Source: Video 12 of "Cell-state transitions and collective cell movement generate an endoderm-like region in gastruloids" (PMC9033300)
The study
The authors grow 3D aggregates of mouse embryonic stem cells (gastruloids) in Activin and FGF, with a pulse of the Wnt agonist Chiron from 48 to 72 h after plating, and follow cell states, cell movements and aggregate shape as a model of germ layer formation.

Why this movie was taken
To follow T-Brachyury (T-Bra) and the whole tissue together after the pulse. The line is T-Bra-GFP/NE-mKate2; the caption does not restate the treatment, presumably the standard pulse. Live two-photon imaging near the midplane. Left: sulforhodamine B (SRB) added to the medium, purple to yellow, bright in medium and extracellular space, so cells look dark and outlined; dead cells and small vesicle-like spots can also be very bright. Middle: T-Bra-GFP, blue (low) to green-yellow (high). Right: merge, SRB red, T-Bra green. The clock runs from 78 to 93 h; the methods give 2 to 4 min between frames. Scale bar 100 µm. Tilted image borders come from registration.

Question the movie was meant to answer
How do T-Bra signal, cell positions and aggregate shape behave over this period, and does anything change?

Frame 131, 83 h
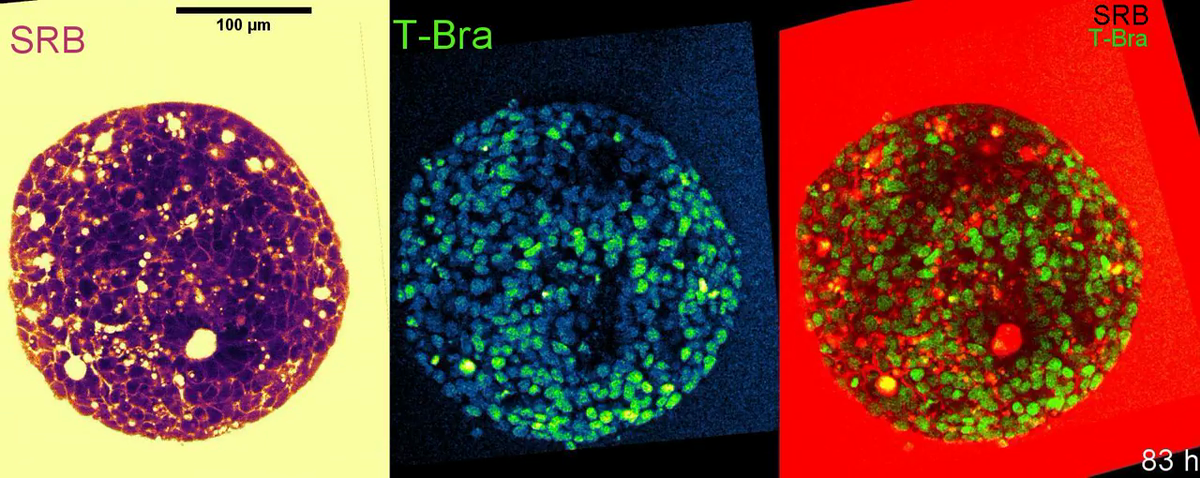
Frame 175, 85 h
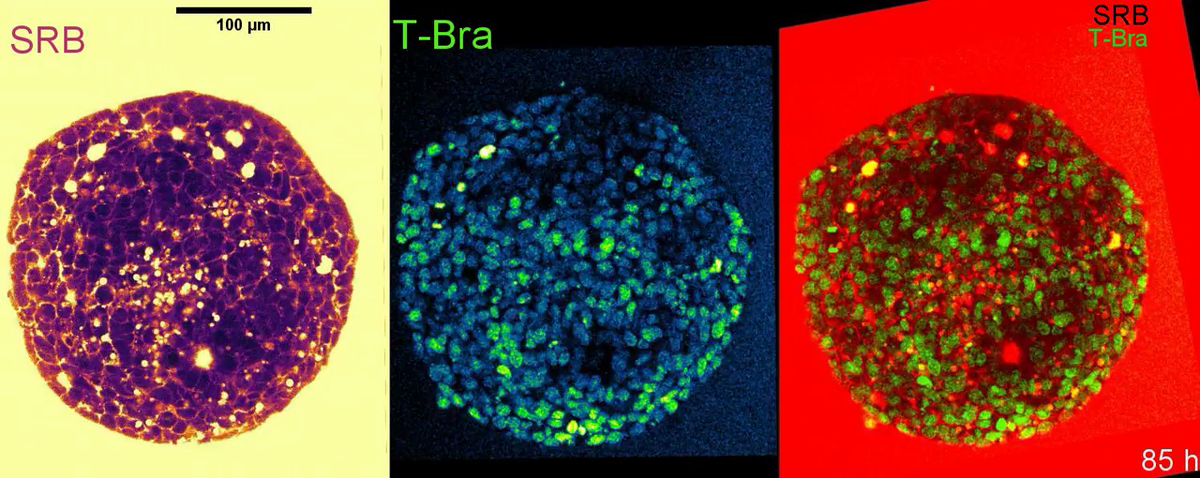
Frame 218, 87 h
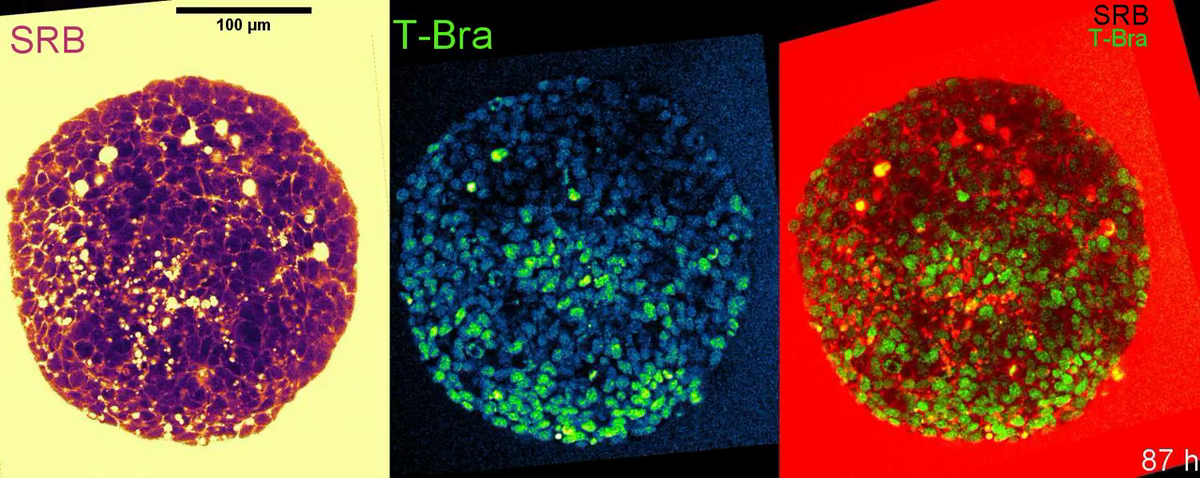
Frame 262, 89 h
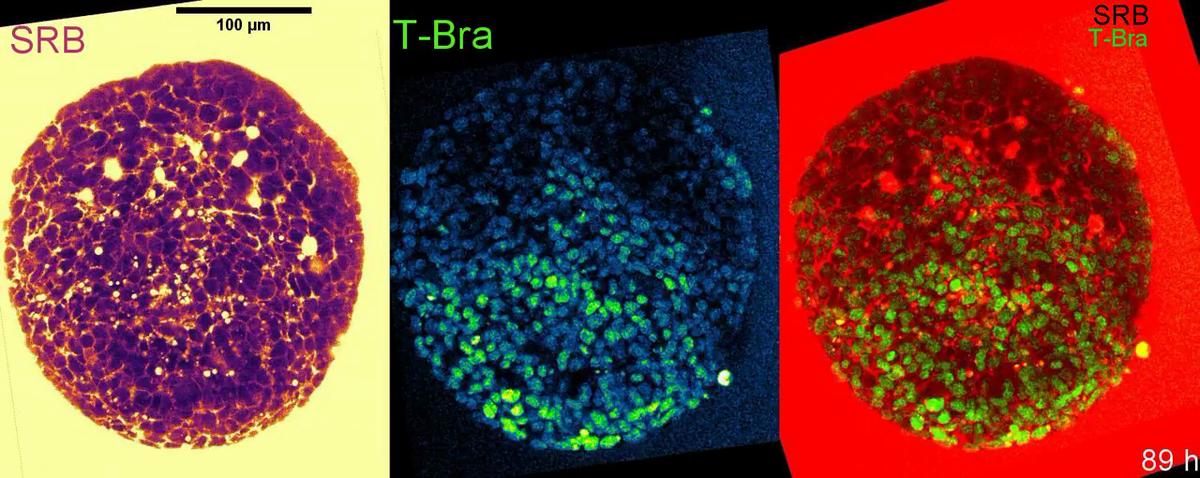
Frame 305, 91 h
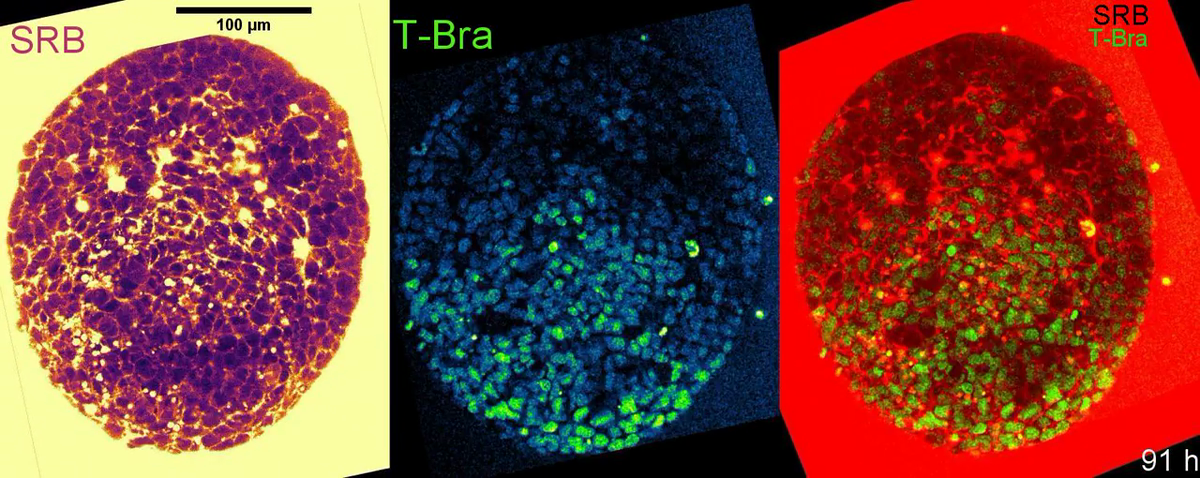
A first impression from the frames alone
The aggregate circulates like a droplet: core toward the T-Bra-rich pole, both flanks toward the T-Bra-poor cap. Seen: opposed movement of core and flanks starts weakly about 82-83 h, while the outline is still round, and becomes a two-sided loop that lasts through elongation. The background does not predict it. Inference: a tension gradient along the surface could pull the outer layer toward the cap and drive the core back (Marangoni-like). The flow would then help sort T-Bra states and is not just a by-product of elongation, since it precedes lasting shape change. Active migration along internal boundaries is an alternative.

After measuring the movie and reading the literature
Embryonic cell ball circulates; paper shows it
In four of four pulsed balls of mouse stem cells, the core moves toward one end while the sides move back the other way; the authors already report this circulation, and the movies cannot show what drives it.

The test that would decide the proposed cause, measuring or perturbing surface tension, cannot be run on these movies. What they do show is motion.

In the main movie the core moves toward the T-Bra-rich end while both outer flanks move toward the opposite cap. Relative speed was near zero at 78-80.5 h, 10 µm/h at 80.5-83 h, 3.5 at 83-85 h and about 12 afterwards. Rigid motion was removed, and flow of the T-Bra channel agrees. The first burst was oblique, the left side paused, and the right side was later stronger. Three other pulsed aggregates show the same pattern, one weakly and unevenly, making 4 of 4.

The flow tends to come before lasting elongation. In the main movie and video 13 it is strong while height and width are about equal. In video 8 the lead is between zero and 2.6 h, depending on the shape threshold; video 14 cannot be tested. Video 13's onset was not filmed.

This is the source paper's own result. The text describes directed flow, backward flow at the periphery and no recirculation without the pulse. Figure 4 plots and draws the loop, a supplement shows unpulsed controls, and Video 15 is the flow field of this movie. Figure 1G also shows T-Bra polarizing before shape, in 11 aggregates.

A surface-tension gradient is plausible, at about 60%. A later paper names 'Marangoni-like tissue flows' in its title, but I could not open it. Active migration would look similar here.

Does the flow help gather T-Bra at the pole? The answer is mixed. In the main movie, tracers carrying the 80.5 h pattern keep a dipole near 5 µm to 89 h, while the real one reaches 29; transport contributes only later. I first read this as a general point, but two further aggregates went against it. In videos 13 and 14 the flow moves T-Bra toward the pole, and predicts more polarity than is seen. So transport favours the pole in 2 of 3 and is neutral early in 1 of 3. In none does it alone predict the measured dipole. Local change of T-Bra, exchange between planes and bleaching are not separated.

Overall: a correct observation, already published with controls; a mechanism already named in print but untested here; and a sorting role that is neither shown nor excluded. Interest is low.

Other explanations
1. Rotation, registration or drift artefact, under 3%: rigid motion removed, two channels agree, two flanks oppose the core, 4 of 4 aggregates. Depth drift is not measured; it cannot easily give this pattern but can alter T-Bra means.
2. Pure by-product of elongation, about 10%: strong flow at height/width near 1 in the main movie and video 13. Against certainty: the lead in video 8 can be zero at the lowest threshold.
3. Active migration or sorting along internal boundaries, about 25%: untested; would look the same in these channels.
4. Growth or division gradients, about 5%: in-plane area grows 3-4% per h in the main movie and the index cancels uniform expansion.
5. For the T-Bra mismatch in all 3 aggregates: local gain or loss of T-Bra, exchange of cells with other planes, or bleaching and depth dimming. Not separated. Overall T-Bra fading in videos 13 and 14 makes bleaching or down-regulation a real concern there.

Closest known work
Nearest opened: PMC9033300 (source, passages and figures): same movie, same recirculation and direction, with unpulsed control. Left over from my work: onset timing with a lull, and the mixed transport test.
Gsell, Tlili, Merkel, Lenne, 'Marangoni-like tissue flows enhance symmetry breaking of embryonic organoids', Nat. Phys. 2025: not opened, not returned by the search; citation seen in PMC13752376. Its title states both the mechanism and the role in symmetry breaking proposed by the first reader.
PMC13752376 (opened, passages): cites both for rearrangements forming one mesoderm pole; its own subject is gastruloids on laminin.
PMC12621816 (opened, passages): agent model of adhesion/surface tension and chemotaxis; no match for Marangoni or flow.
PMC11806193 (McNamara et al. 2024): could not be opened.

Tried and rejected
A general claim that the early flow does not build the T-Bra pole: rejected, it holds in 1 of 3. Start at 82-83 h: the burst starts at 80.5-81 h. One robust onset time in the main movie: it moves with the smoothing window. Left/right curl signs as evidence: forced opposite by mean subtraction. Full-length use of videos 13 and 14: the aggregate leaves the frame, so only 78-84.5 h and 90-96 h were used. Nine searches did not return an openable text of the Marangoni paper.

